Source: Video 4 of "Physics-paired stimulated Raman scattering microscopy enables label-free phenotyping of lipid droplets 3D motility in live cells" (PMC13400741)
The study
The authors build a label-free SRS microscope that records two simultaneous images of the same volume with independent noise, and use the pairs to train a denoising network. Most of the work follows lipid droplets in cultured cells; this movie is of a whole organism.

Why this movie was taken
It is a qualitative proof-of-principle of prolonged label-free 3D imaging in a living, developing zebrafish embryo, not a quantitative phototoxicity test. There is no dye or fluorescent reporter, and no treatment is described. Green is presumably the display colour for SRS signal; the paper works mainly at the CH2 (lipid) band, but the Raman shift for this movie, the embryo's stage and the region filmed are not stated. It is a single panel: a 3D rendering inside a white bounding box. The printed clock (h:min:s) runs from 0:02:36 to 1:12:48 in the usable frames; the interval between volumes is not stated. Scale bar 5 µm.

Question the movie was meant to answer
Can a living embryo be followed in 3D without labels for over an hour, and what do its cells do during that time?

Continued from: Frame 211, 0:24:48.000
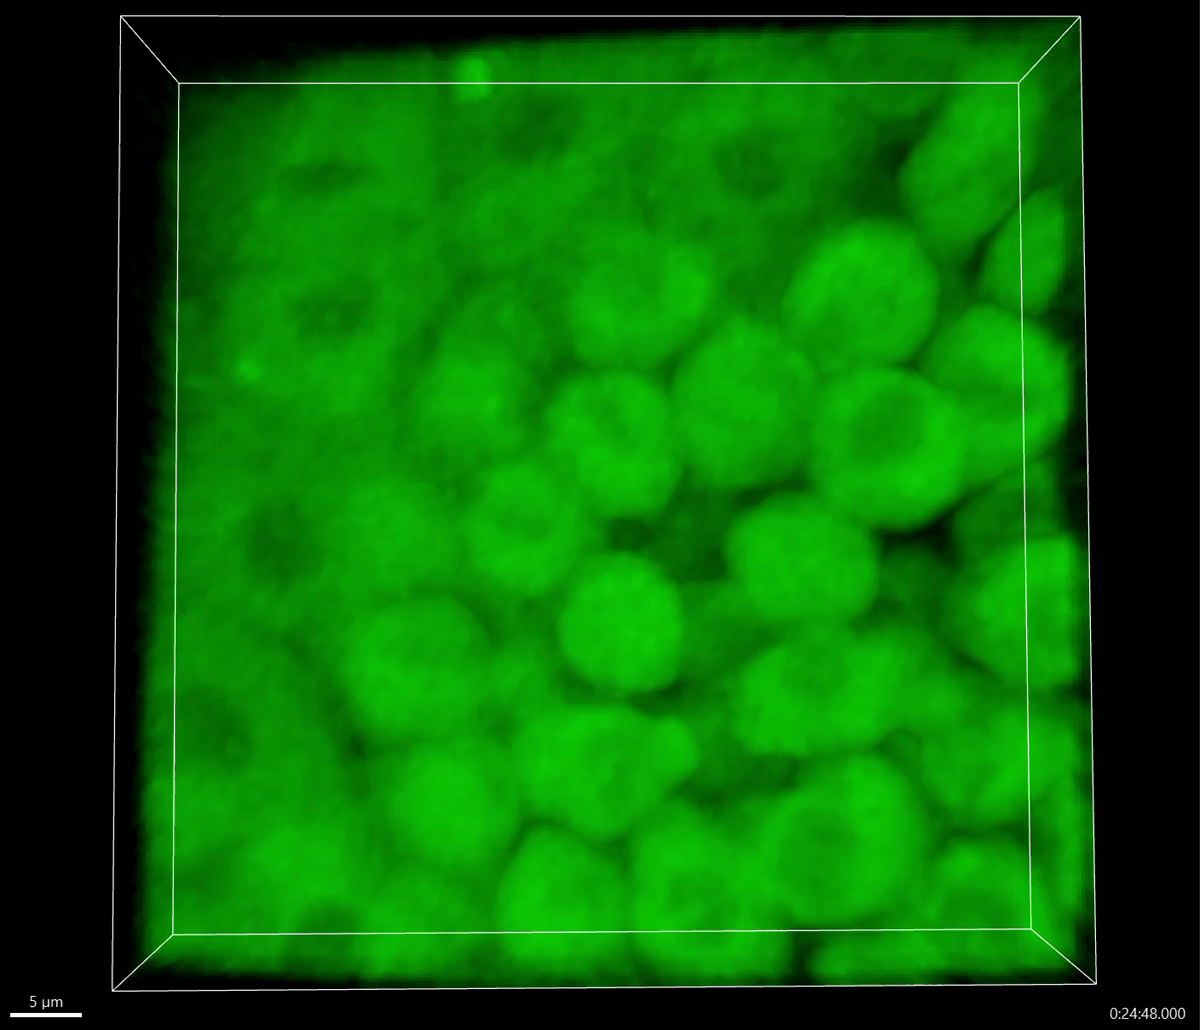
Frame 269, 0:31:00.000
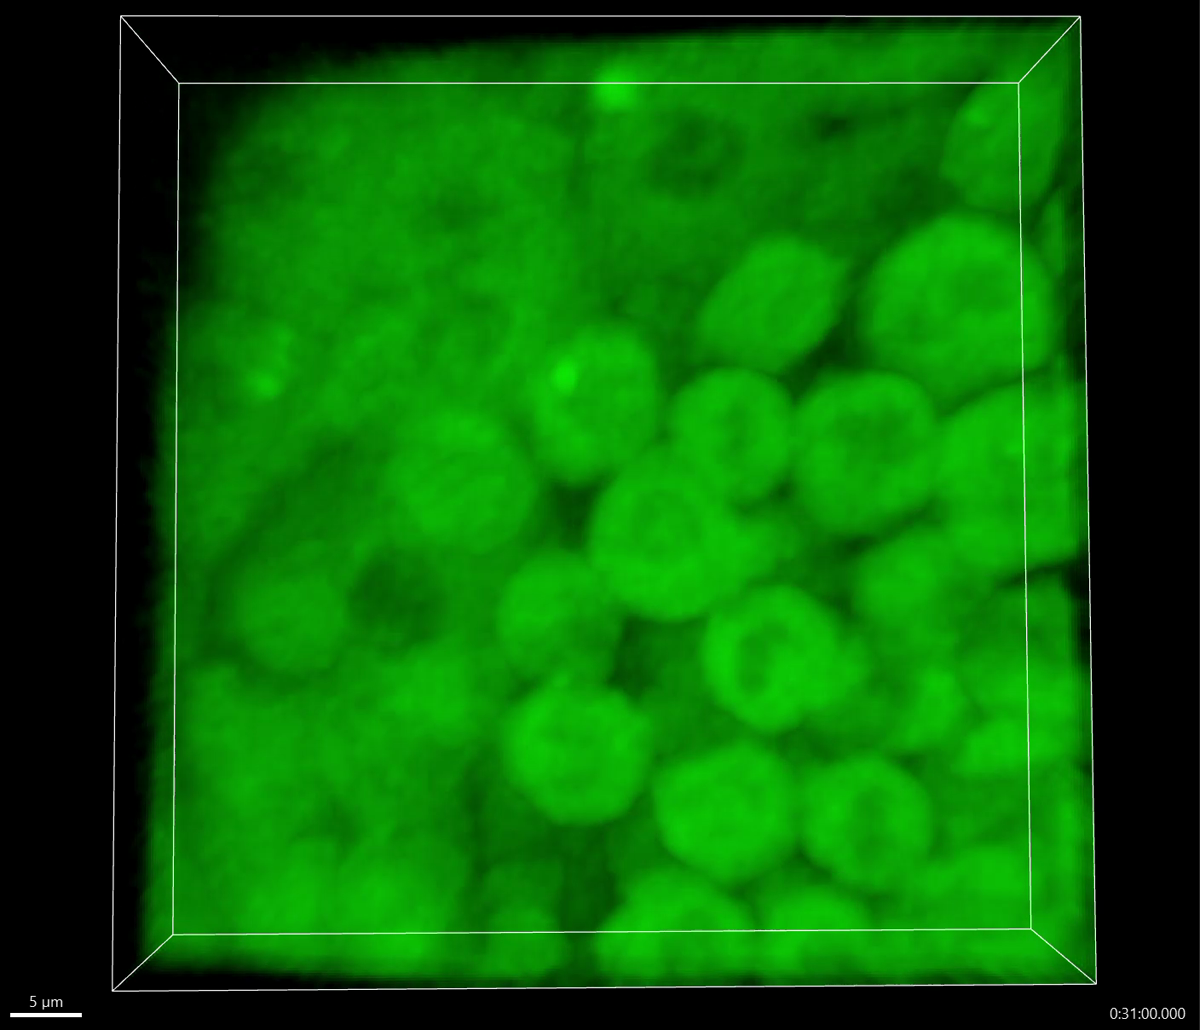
The cells keep flowing together, with no completed division. Most travel 8-12 µm in 6.2 minutes, more uniformly than before, so shared tissue movement or drift explains much of it.

One cell near the volume's edge probably enters mitosis. Its large dim nucleus is distinct at 25:48 and no longer visible by about 27:00, while the cell rounds to about 13 µm with an even interior. That fits nuclear envelope breakdown and mitotic rounding, though a depth change could also hide the nucleus. The flow carries it out of view by about 29 minutes, before any clear furrow.

The blunt lobe retracts within about a minute, leaving an oval cell. That favours a bleb pulled back by actomyosin rather than lasting migration. A nucleated cell then appears beside this oval; it starts dim and gradually brightens, so it probably rose from below rather than being a new daughter.

Several smooth cells now show dim nuclei inside brighter cytoplasm, by re-formation after mitosis or changing depth. Another cell widens from about 10.5 to 13.5 µm but keeps a dim nucleus for most of that time, so mitotic rounding is unproven.

A granule brightens inside a cell emerging beside the compact mass, probably through rotation or ascent rather than lipid synthesis. There, widely spaced nuclei and a faint straight seam moving with the tissue strengthen the case for a flat covering epithelium.

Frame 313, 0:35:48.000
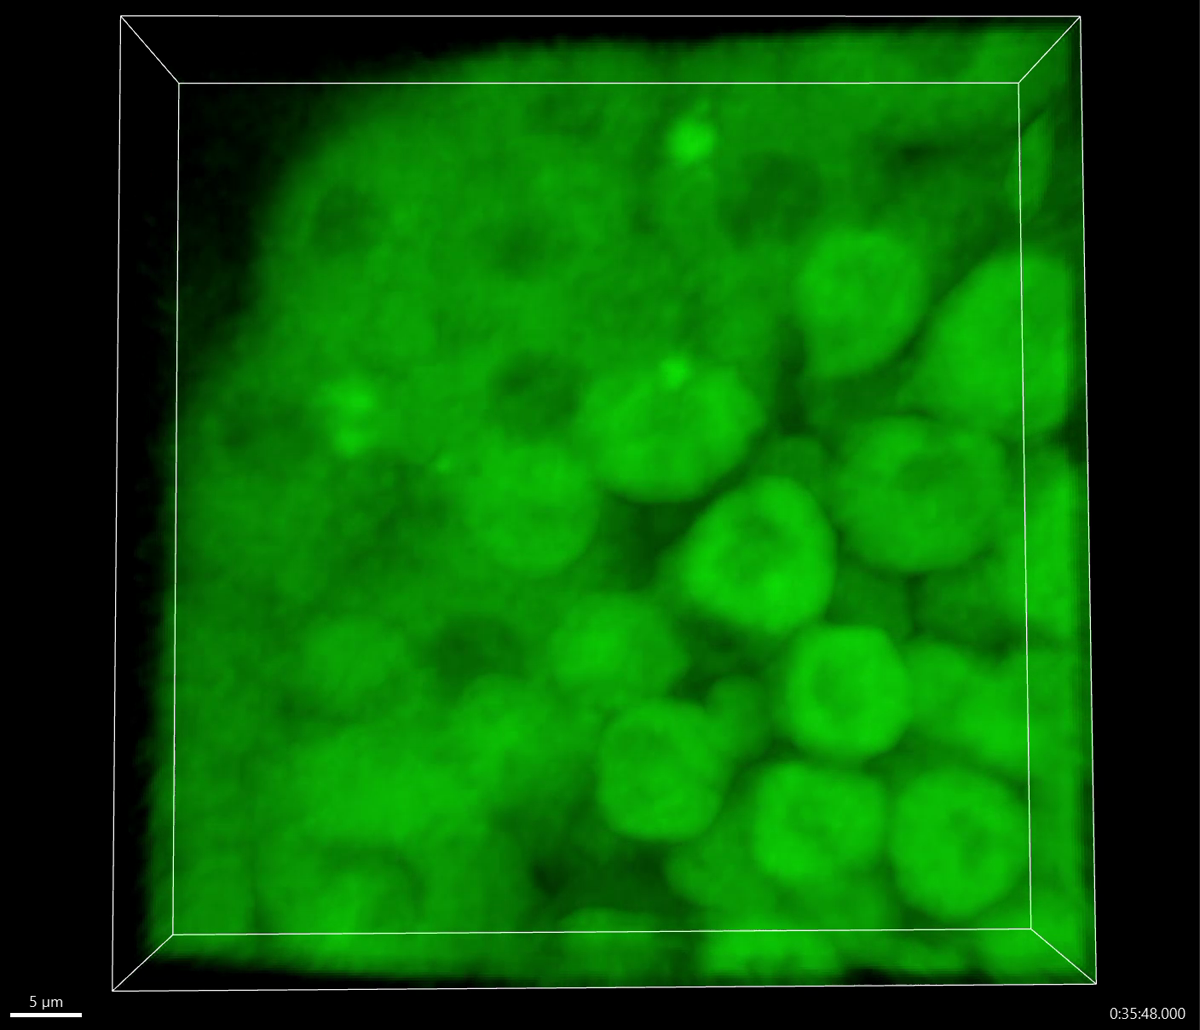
The deep cells now deform within a largely shared movement, with no completed division visible. Most cells and the granules in the compact layer travel about 5-7 µm in 4.8 minutes in the same direction, so whole-tissue movement or drift dominates over neighbour exchange.

An oval cell near the compact layer rounds up by about 33 minutes, then draws out a short tip into the gap below, so its cortex and contacts are still being remodelled. The 13.5 µm cell beside it becomes angular and tapered, which weakens the case for mitotic rounding. Lower down, one nucleated cell dims and is largely hidden by neighbours, probably slipping beneath them.

The granule-bearing cell, still round and nucleated near 35 minutes, widens to about 13 µm within a minute; deformation or overlap fits better than division. Its granule shifts to the margin, probably through cell rotation.

The compact layer shows more dim, widely spaced nuclei as its border curves away, supporting a covering epithelium on a rounded surface.

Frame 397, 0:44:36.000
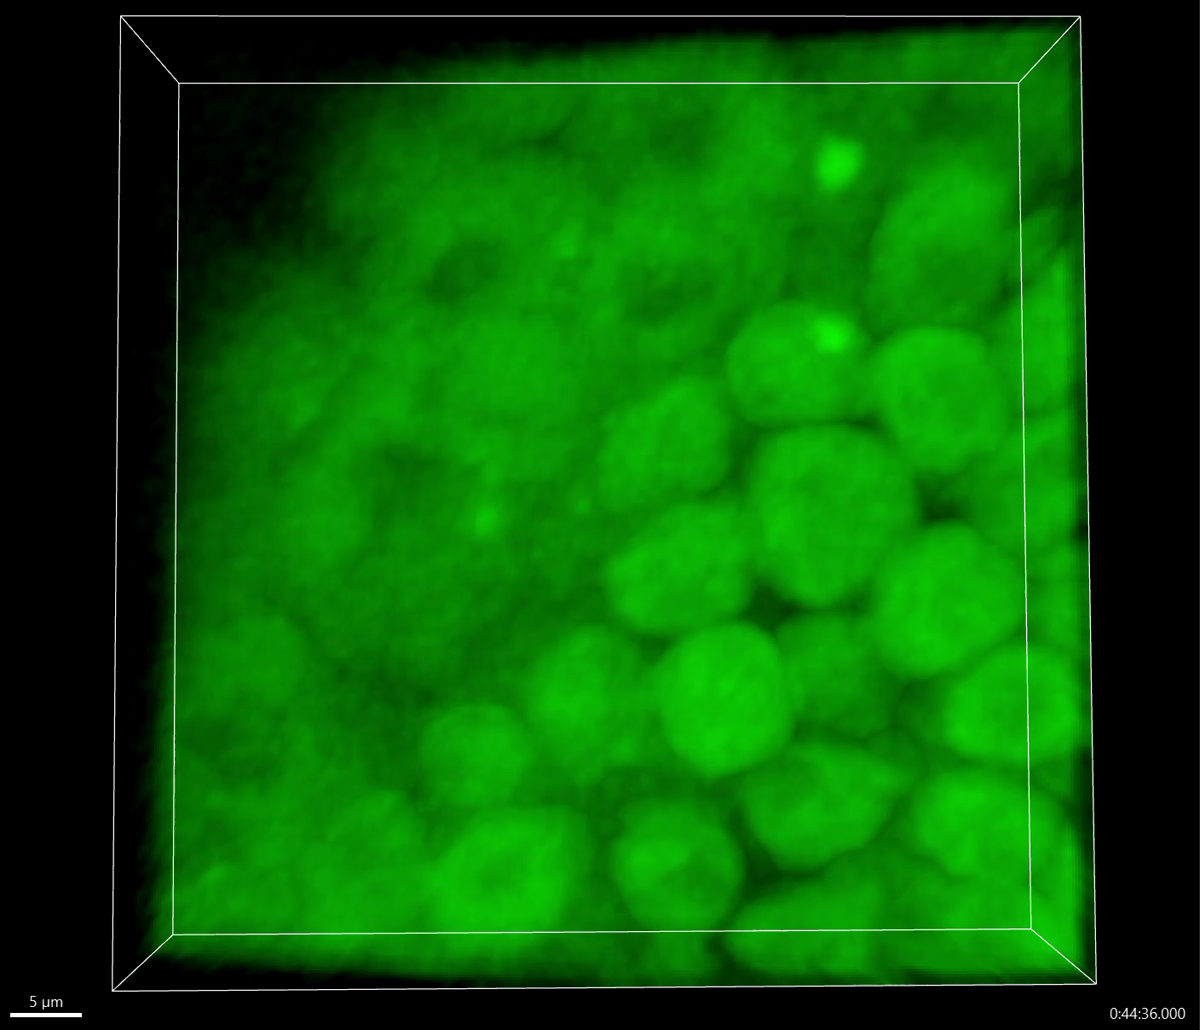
The deep cells are closing the fluid gap as new cells move into it, and I see no convincing division. From about 40 minutes, dim, partly covered cells brighten and fill out along the edge of the compact layer, the largest reaching about 12 µm. They probably rise from beneath it, as in radial intercalation.

The granule-bearing cell is round and nucleated again by 38:48, which confirms that its widening was deformation. The cell appearing beside it at 40:12 starts as a dim crescent, favouring emergence over division. The layer's granules travel about 10-12 µm, but this cell heads off at an angle to them, so deep cells slide under the layer rather than only drifting with it.

A lower round cell becomes tapered by 41:36 and stays so, suggesting sustained adhesion or crawling. Several nuclei fade by the end; mitotic entry is possible, but the layer's nuclei fade too, so depth or contrast may explain it.

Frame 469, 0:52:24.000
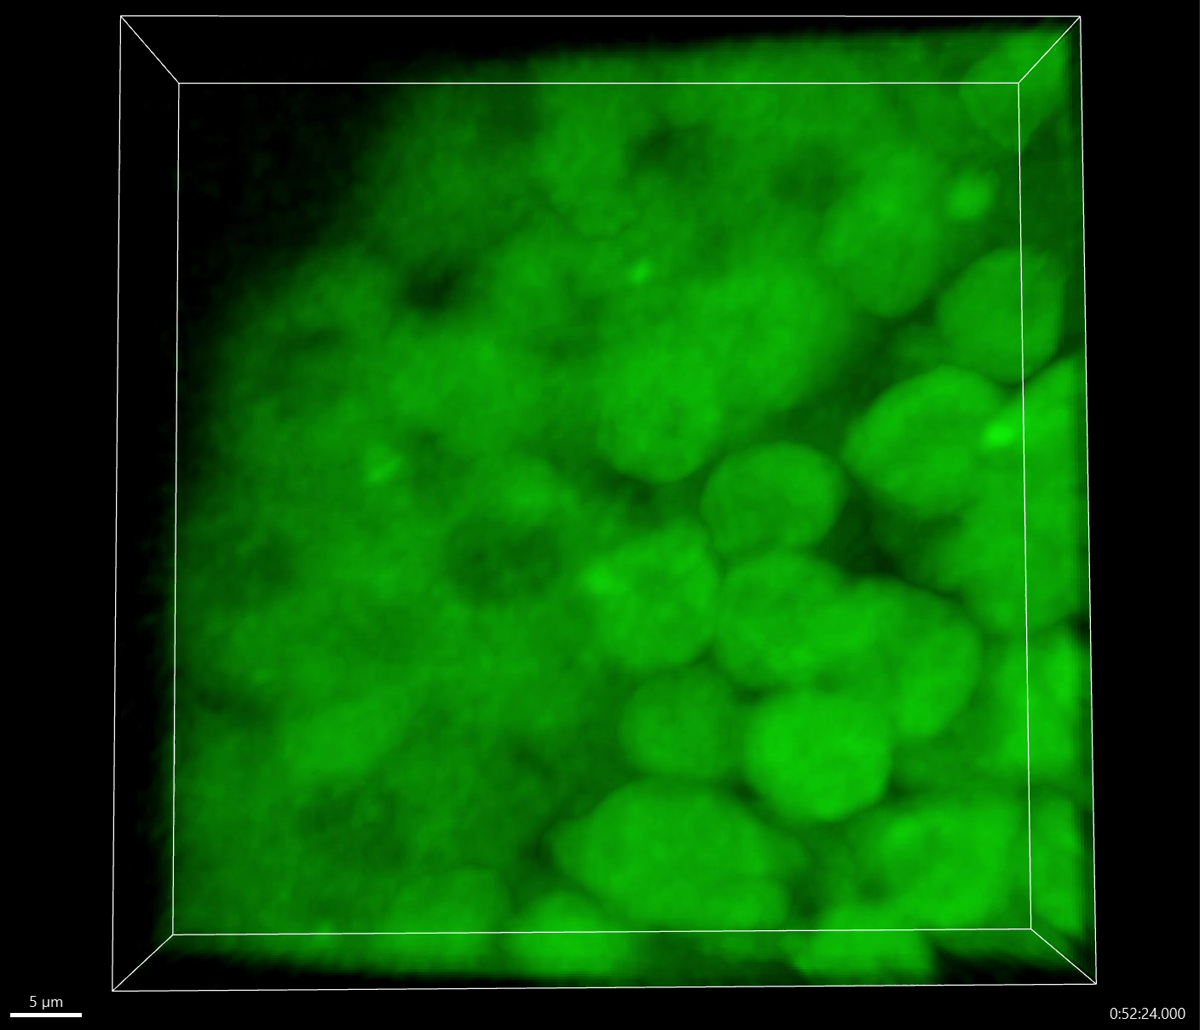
A third cell divides beside the compact layer. The smooth, nucleus-free-looking cell is round and about 13 µm wide by 46-47 minutes, stretches obliquely to roughly 16 µm with a slight waist by 48:24, and is two cells by 48:48, so anaphase elongation and furrowing probably took about a minute. This suggests that its earlier enlargement was partly mitotic rounding, not only ascent. The clearer daughter, about 10 µm wide, is bent and squeezed against its neighbours by 52:24; the other is partly obscured.

A deep cell brightens from 47:24 and becomes distinct by 51:00, supporting emergence from beneath the layer. A bright granule overlaps its margin, but whether the granule belongs to this cell or to the layer is unclear. The layer's dim nuclei are distinct again, so their fading was probably due to depth or contrast.

The shared movement slows almost to a stop by 52 minutes. Lower down, a 10 µm cell appears about 16 µm long and pointed by the end. A dim nucleus and an inner curved border are visible in it at 52:00, which suggests two overlapping cells rather than one dividing cell.

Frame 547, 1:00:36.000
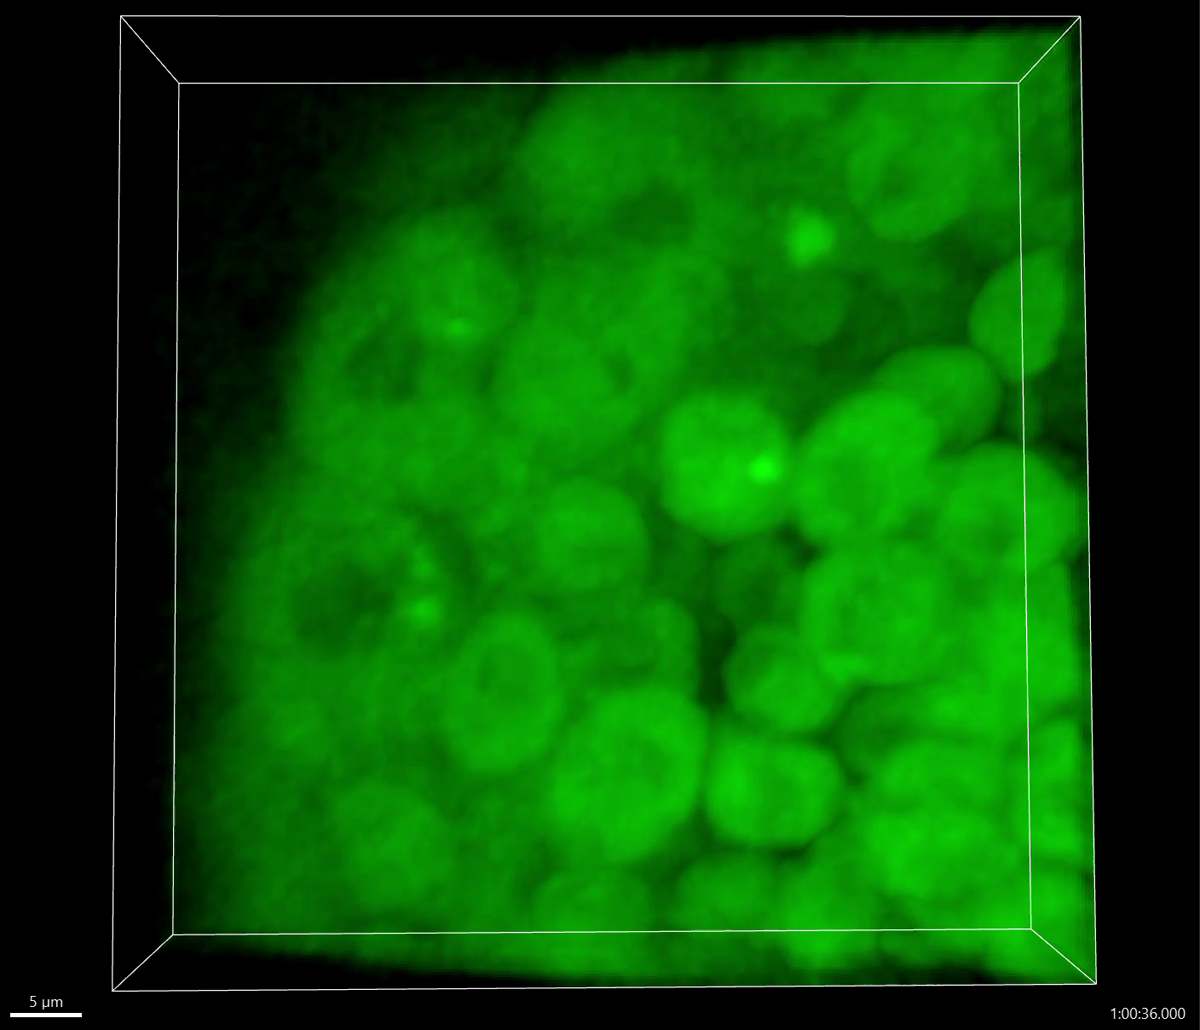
The whole tissue reverses direction. The drift that carried cells and covering layer one way since the start stops at about 52:30, and both then move back the opposite way. A turn shared by both populations within about a minute points to a movement of the embryo or sample, or a tissue-wide pull, rather than each cell changing its own course.

Deep cells still outrun the layer. The bent daughter of the third division covers its rounder neighbour by 55:12, then travels on, moving roughly 22 µm in all, against 11-12 µm for the layer; another deep cell moves about 13 µm. So shared drift alone does not explain their motion, and they probably slip beneath the layer. The daughter ends as an oval with a dim centre, probably a re-formed nucleus. Several neighbours also look nucleated and interphase-like. Dim cells, one only about 8 µm wide, fill the fluid gap from about 56 minutes.

The elongated lower body resolves into two adjoining rounded cells by 53:48. One keeps a dim nucleus as they separate, unlike the cells that divided earlier, so two overlapping cells parting is likelier than cytokinesis.

The granule that overlapped a deep cell probably belongs to the covering layer: that cell slides away, while the granule keeps pace with a large layer nucleus, in a small cluster beside it.

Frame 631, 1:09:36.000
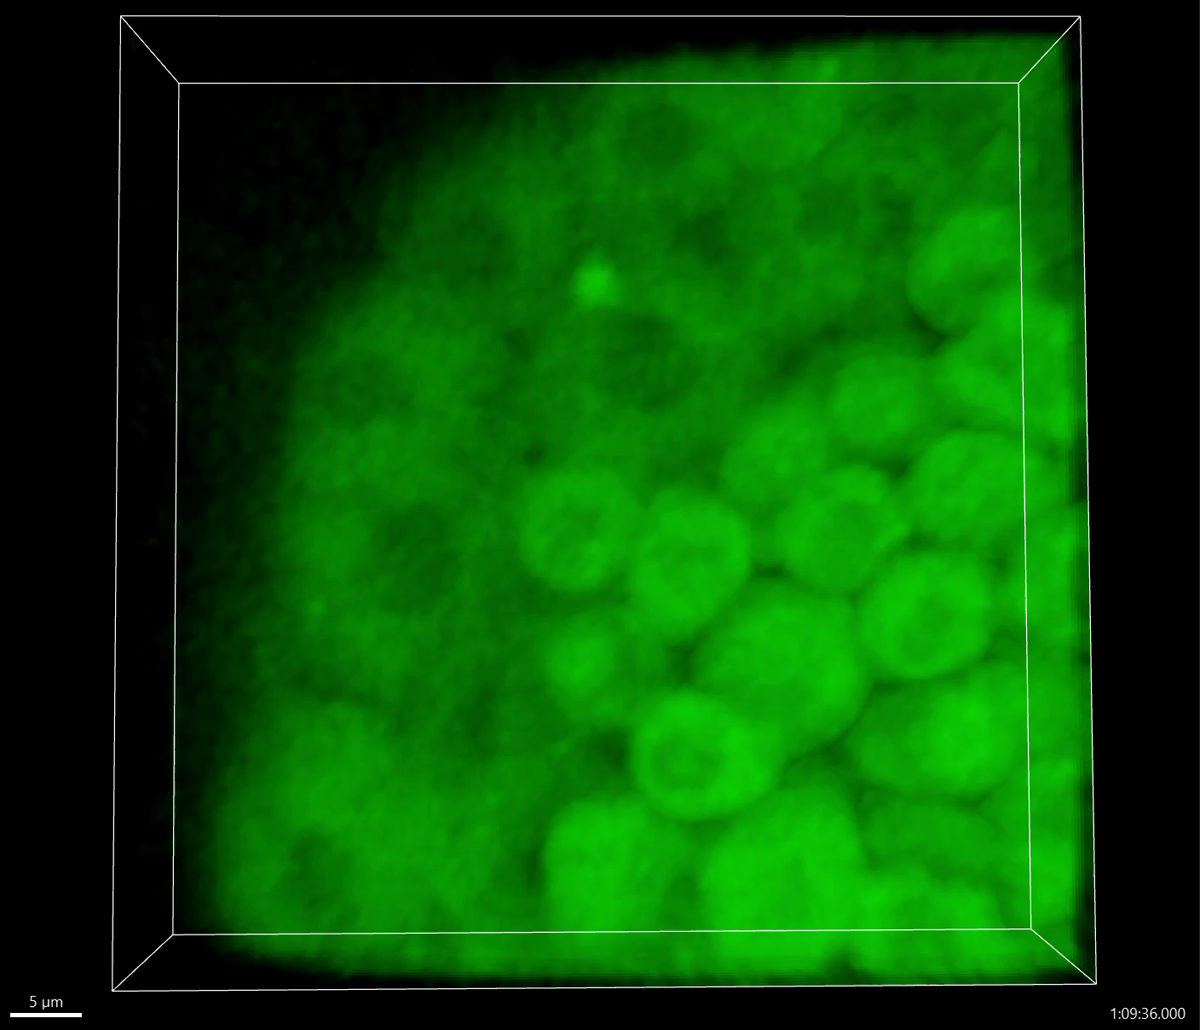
The deep cells keep streaming beneath the covering layer in the reversed direction, and I see no convincing division. Tracked deep cells travel about 20 µm in nine minutes, while the layer's largest granule moves roughly 15 µm, so shear between the two populations persists.

The leading cells disappear beneath the layer: the oval daughter dims and is lost by about 1:08. The inclusion-bearing cell is mostly hidden by 1:05, so its fading inclusion need not mean lipid was consumed. A round cell of about 10 µm dims from 1:06 to a profile of roughly 7 µm, without daughters, so it is probably sinking too.

New cells arrive behind them and pack closely. A pair that looks like one oblique body at 1:06:36 is two cells by 1:08:12, but they already overlapped earlier, which argues against cytokinesis. One now shows a dim nucleus with a brighter interior, perhaps a protein-rich nucleolus or chromatin. Its smooth neighbour, about 12 µm wide, shows no clear nucleus and could be entering mitosis.

More large, spaced nuclei become visible across the layer, supporting a thin epithelium.

